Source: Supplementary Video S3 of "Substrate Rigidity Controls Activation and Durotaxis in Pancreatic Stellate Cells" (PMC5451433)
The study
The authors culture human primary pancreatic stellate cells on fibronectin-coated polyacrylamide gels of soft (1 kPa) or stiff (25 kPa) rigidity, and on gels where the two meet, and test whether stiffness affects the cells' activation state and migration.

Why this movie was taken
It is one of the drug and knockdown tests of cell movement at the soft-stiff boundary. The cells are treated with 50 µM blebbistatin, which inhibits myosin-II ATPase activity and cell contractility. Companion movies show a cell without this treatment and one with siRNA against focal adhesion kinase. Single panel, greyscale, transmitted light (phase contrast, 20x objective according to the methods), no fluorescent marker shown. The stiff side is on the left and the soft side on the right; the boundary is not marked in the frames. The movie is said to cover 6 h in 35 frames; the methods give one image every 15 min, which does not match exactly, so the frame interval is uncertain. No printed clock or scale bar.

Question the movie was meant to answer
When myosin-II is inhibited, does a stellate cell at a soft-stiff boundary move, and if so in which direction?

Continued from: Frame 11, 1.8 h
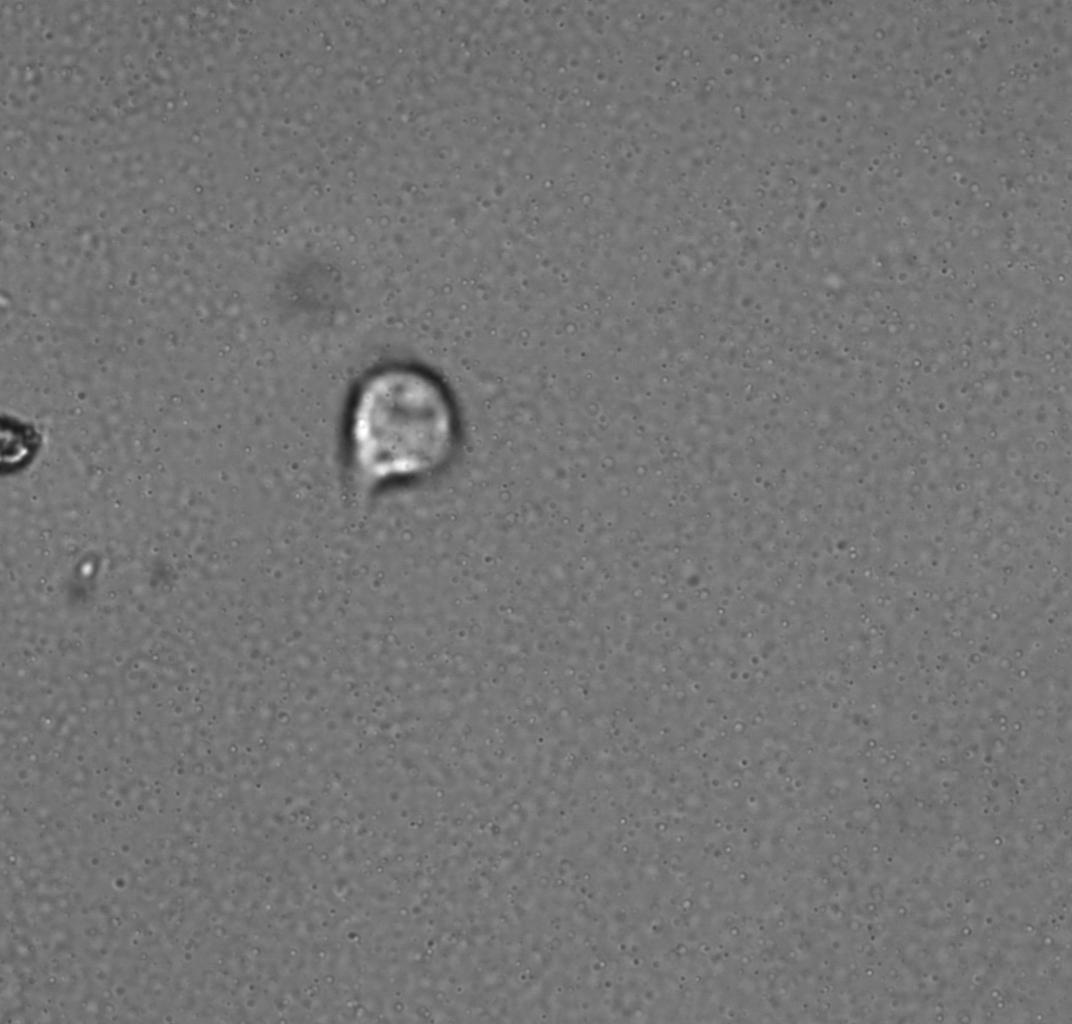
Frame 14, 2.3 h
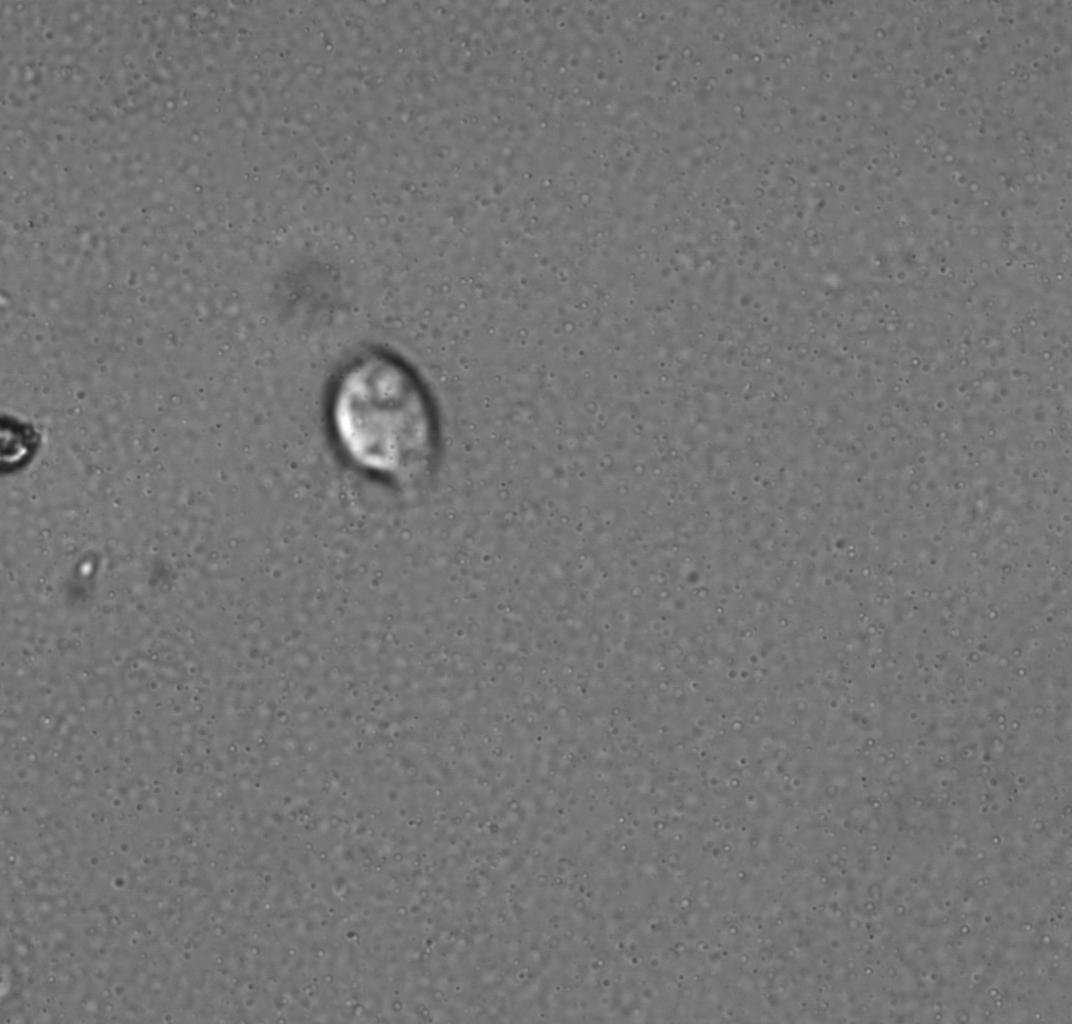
The cell reaches its flattest state since the first spreading and then thickens again as it moves a short way toward the stiff gel, so its drift toward soft was not sustained. The stiff-facing corner first shortens and then disappears, with almost no change in overall position. This weakens my idea at 1.8 h that the cell struggled to free that attachment: it let go within about 20 minutes, probably through adhesion turnover or elastic recoil, perhaps with residual myosin-II pull.

Over the same two frames the refractile rim loses about a third of its contrast, most clearly on the soft-facing side, and internal detail shows across the body, so this is real flattening: actin can build a spread margin again, and this time it has grown over several frame intervals. The cell then narrows into an oval with a darker rim, and both edges shift toward stiff by nearly a fifth of its width, mostly in that last step. Its far end has also advanced along the boundary axis. Internal features keep their arrangement, which argues against free rolling.

The rim stays open and thin at the soft-facing rear corner, possibly a new attachment. No lamella leads on the stiff side, and this back-and-forth still resembles unstable polarity more than durotaxis.

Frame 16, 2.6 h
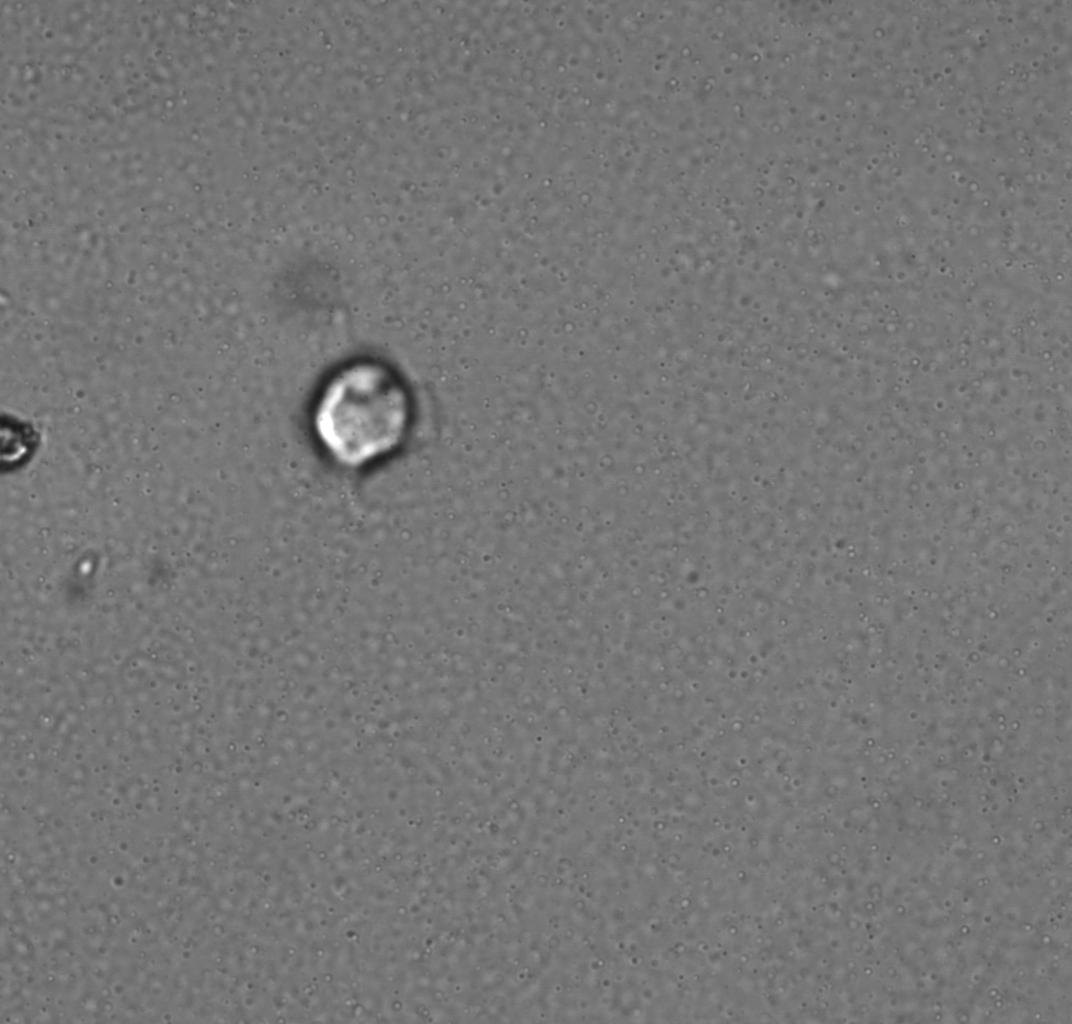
The cell briefly stretches between two ends, then rounds up and moves further toward the stiff gel. Its thin soft-facing corner first becomes a tapered process with a swollen tip, reaching slightly beyond the earlier visible edge. This supports a local attachment there, with either new actin-driven extension or thin membrane thickening as cytoplasm enters it. Within the next frame interval the process is gone. Both edges end up nearer the stiff side by between a fifth and a quarter of the body's width, mostly as it disappears, and the body's area falls by about a quarter, so recoil after adhesion release probably carried the body across.

A faint arc remains near the former soft-facing edge, probably membrane left attached. At one end along the boundary, a small knob is followed by a fine thread reaching further out, and a second, fainter thread extends from the opposite end. These are probably filopodium-like processes or thin membrane left attached, though out-of-focus debris is possible. The cell can still form processes under blebbistatin but does not keep them. This second stiffward step needs no stiffness sensing.

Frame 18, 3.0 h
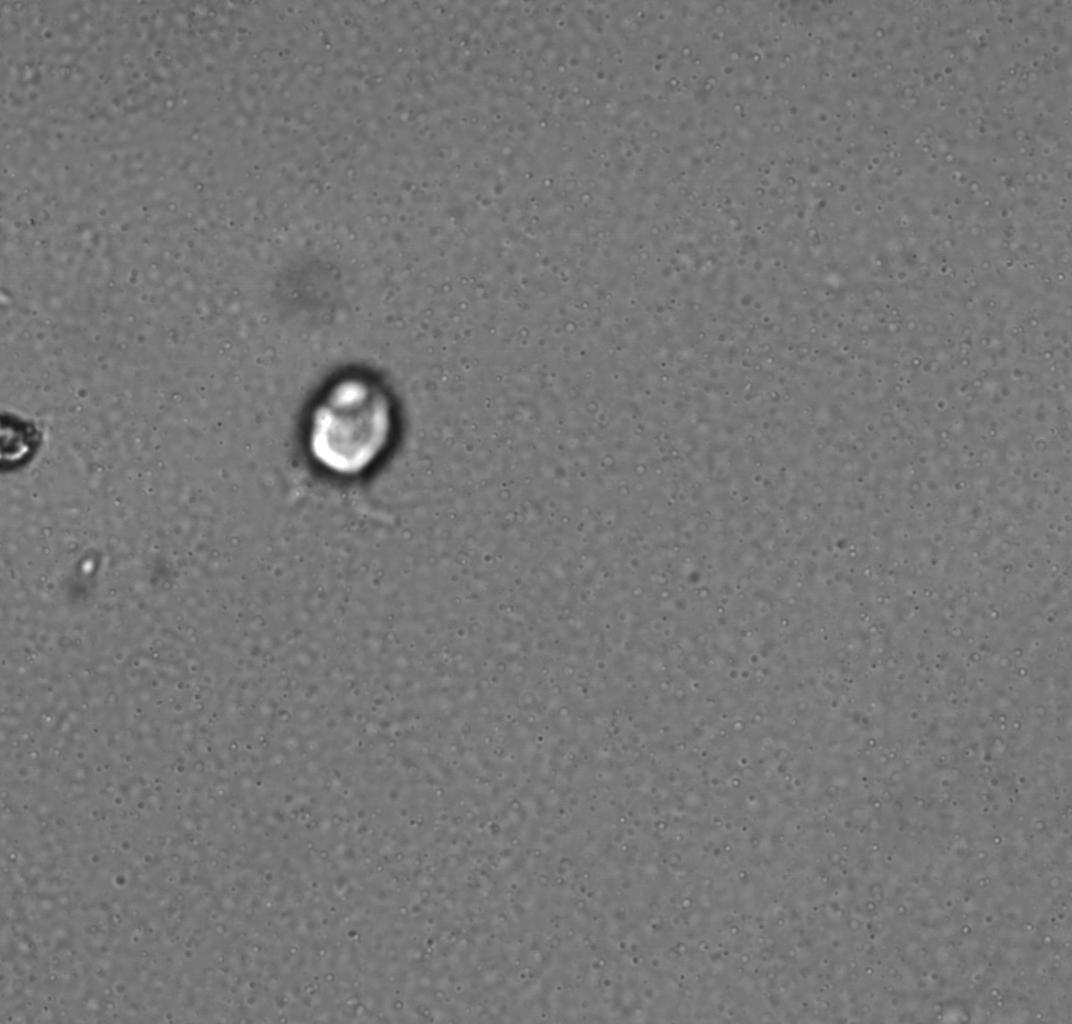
The cell creeps a little further toward the stiff gel and along the boundary, with fine processes at the end it is moving toward, while its body continues to round up. Both its stiff-facing and soft-facing edges shift toward stiff, by about a tenth of a body width on average, mostly in the first step. The faint arc on the soft-facing side fades, as expected if it was attached membrane being let go.

The thread at the opposite end disappears. At the advancing end, the short faint thread gives way to two splayed ones, clearest in the last frame. Because they lie ahead of the body, they are more likely actin-driven, filopodium-like protrusions than retraction fibres, although thin membrane left from earlier spreading is possible. Filopodia need actin assembly more than myosin-II, so blebbistatin need not stop them.

The body becomes narrower and more refractile, probably thicker, and a rounded lobe stands out at its rear. The same bright region was already set off by a dark band in the previous interval, so it is too long-lived for an ordinary bleb and is probably a thick part of the cell body that rounding makes more distinct. Three small stiffward moves now run in succession, but without a broad lamella or strong spreading they remain weak evidence for durotaxis.

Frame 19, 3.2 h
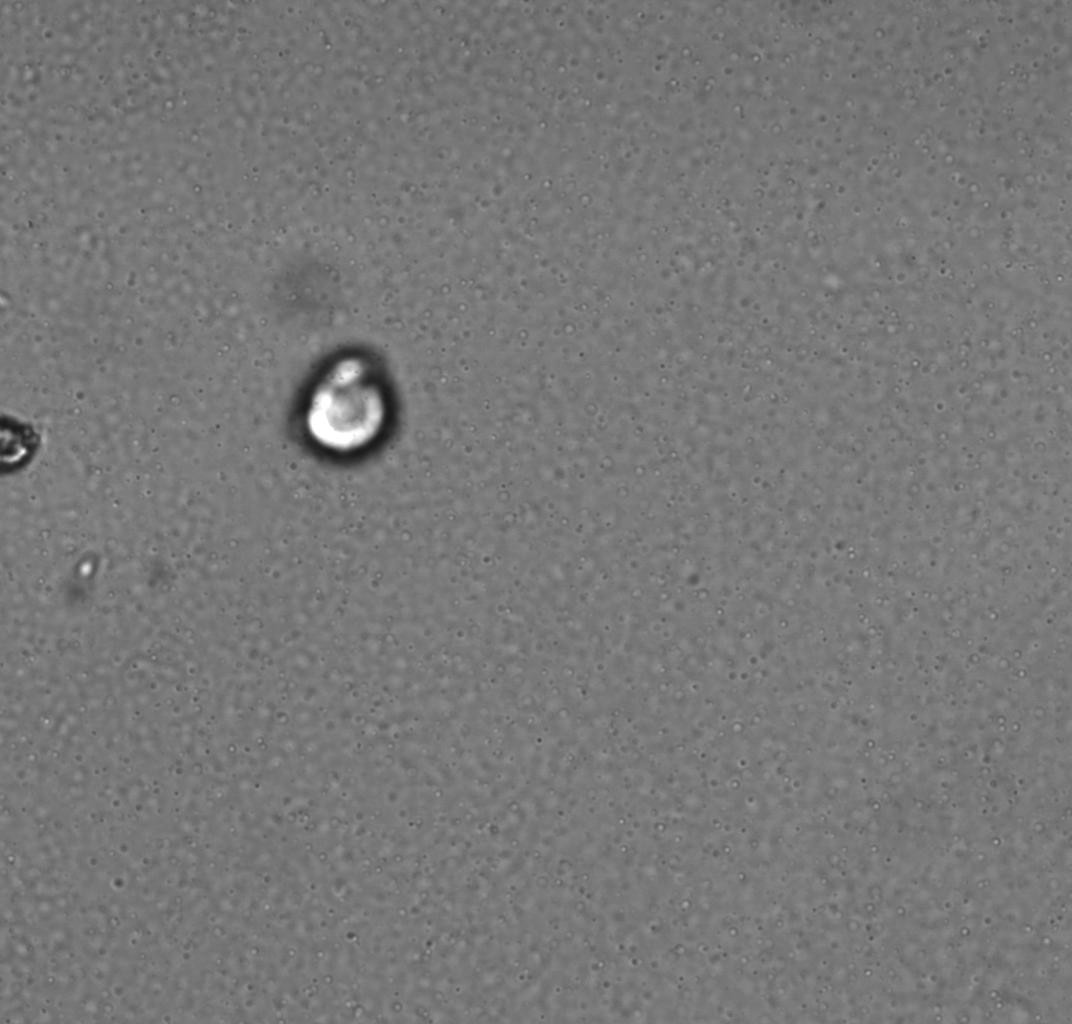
The cell loses its fine processes and backs away from the end where they lay, so they did not become a leading front. Both ends of the body move along the boundary by about a fifth of its length, while marks on the gel barely shift, so this is a real displacement and not just rounding. Probably the weak attachments at that end let go and the body recoiled toward sites still holding at the other end. Filopodia-like processes that never gripped the fibronectin firmly would fit, but release of leftover membrane would too.

The lobe now lies at the end the body moves toward, set off by a deeper cleft on its soft-facing side. It has persisted for several frames, whereas blebs typically last only a minute or two and usually need myosin-II pressure, so a thick cytoplasmic protrusion remains the likelier reading. There is almost no net movement toward stiff, so the stiffward run stalls.

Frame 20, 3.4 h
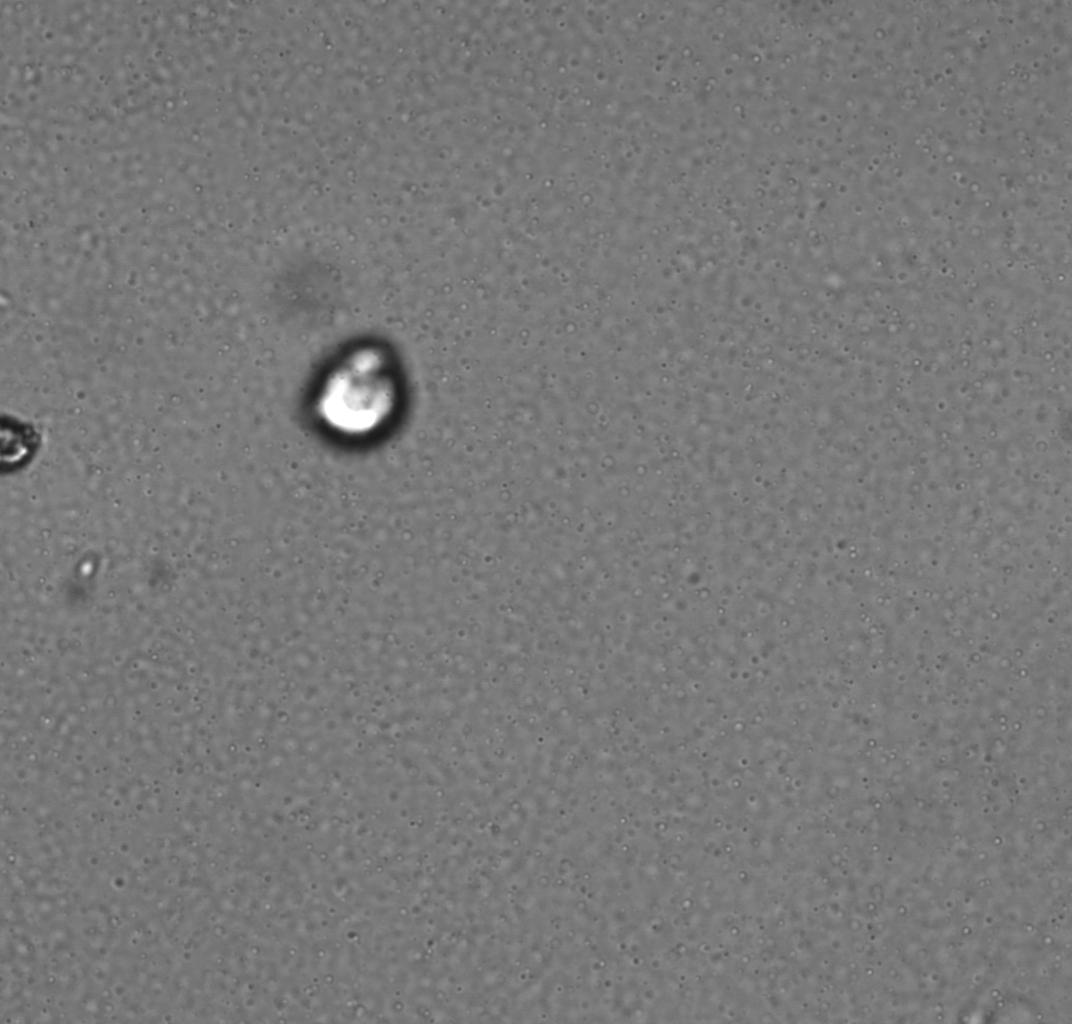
The cell keeps moving lobe-first along the boundary and now also drifts toward the soft gel. Both its stiff-facing and soft-facing edges shift toward soft by about a tenth of its width, and its rear end advances slightly more than its front, so the body shortens a little as it travels.

Elastic recoil should finish within minutes, so this second step the same way makes recoil alone, my explanation at 3.2 h, less sufficient. The lobe and its cleft persist and lead the move, which supports a thick, probably actin-supported protrusion, with cytoplasm following as rear attachments release. A blunt corner on the stiff-facing flank may be one such attachment still letting go. The retained lobe and cleft argue against rolling, though passive sliding of a weakly held body remains possible.

The cell is still thick and refractile, with no lamella. This shift partly undoes the earlier stiffward run, again showing no lasting stiffness bias.

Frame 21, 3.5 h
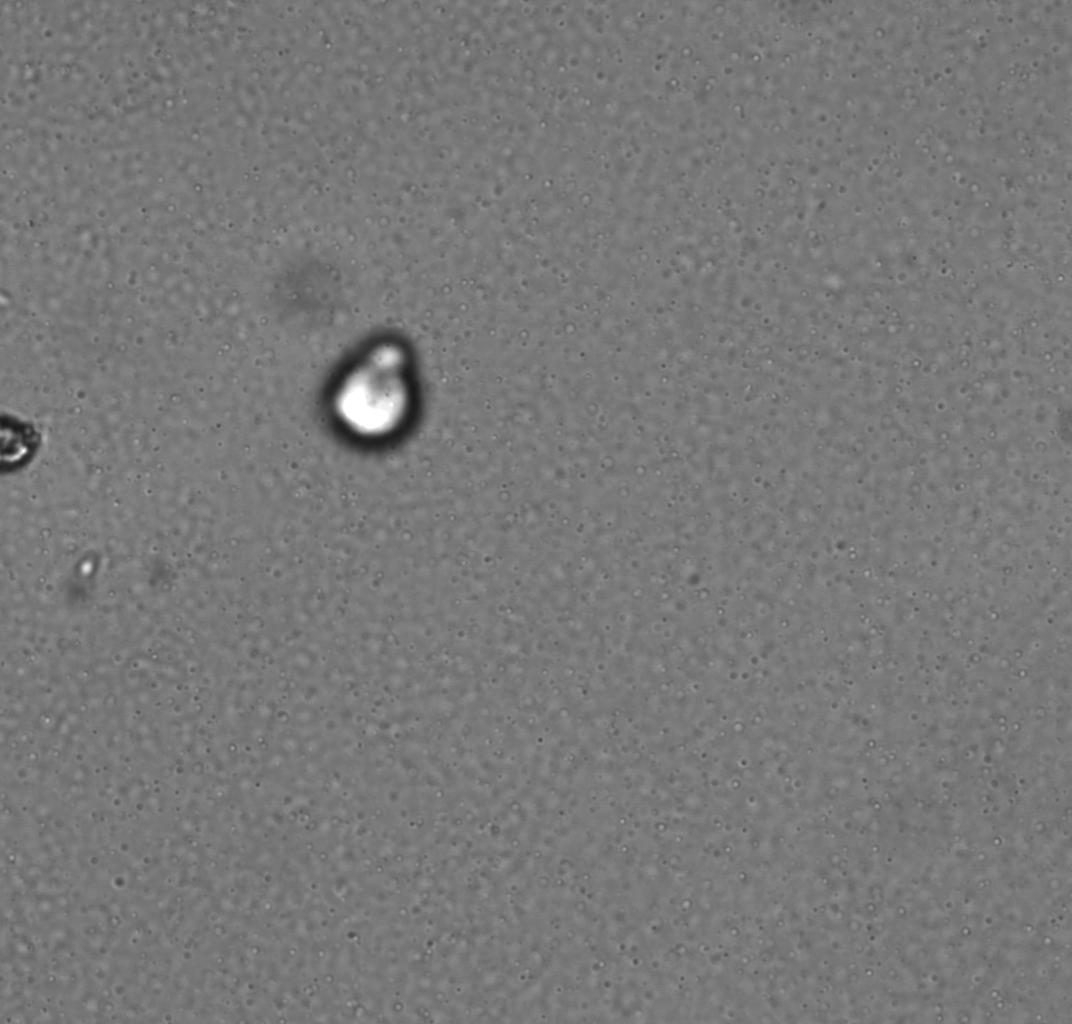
The cell takes another small step toward the soft gel, and its lobe swings that way further than the body does. The lobe shifts by about a fifth of the cell's width. The stiff-facing edge follows by somewhat less and the soft-facing edge by about a tenth, so the body narrows slightly while marks on the gel stay put. Travel along the boundary has nearly stopped: the rear end holds its place and the lobe end gains only a little, leaving a pear shape.

The blunt stiff-facing corner is gone, which supports the idea that it was a trailing attachment. Its release probably let that flank recoil inward. Recoil alone would not carry the lobe and soft-facing edge outward, so a weak actin-driven push at the lobe probably contributes, although pivoting or sliding of a loosely held body could look similar. The lobe stays thick and refractile, with no visible lamella, so this second softward step still does not show a preference for soft matrix.

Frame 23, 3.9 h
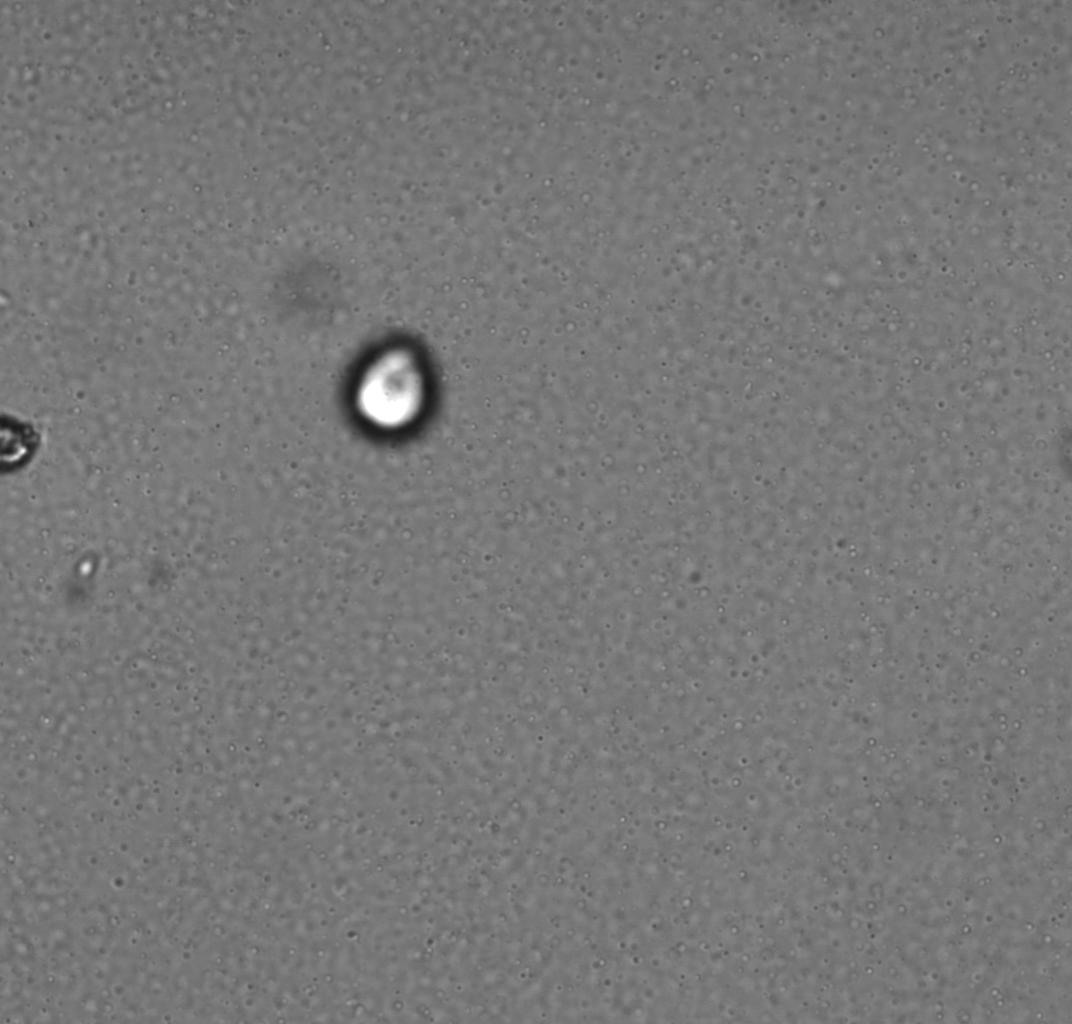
The cell takes its lobe back into the body yet keeps moving toward the soft gel, so the lobe was not essential for this movement. The lobe first merges with the body as its end draws back and the cleft closes, leaving a rounder, smooth-rimmed cell. The same end then pushes out again as a blunter taper without a cleft. In two similar steps, both the stiff-facing and soft-facing edges shift toward soft by about a quarter of the body's width in total, which rounding alone cannot explain.

The lobe's weak attachment probably let go and cortical and membrane tension evened out the shape, with actin later re-extending that end. The darker patch near the old cleft keeps its place inside the body, which argues against rolling, but passive sliding remains possible.

With these two, the cell has made four softward steps in a row. The earlier softward drift also reversed, and no lamella leads, so it still does not establish a preference for soft gel.

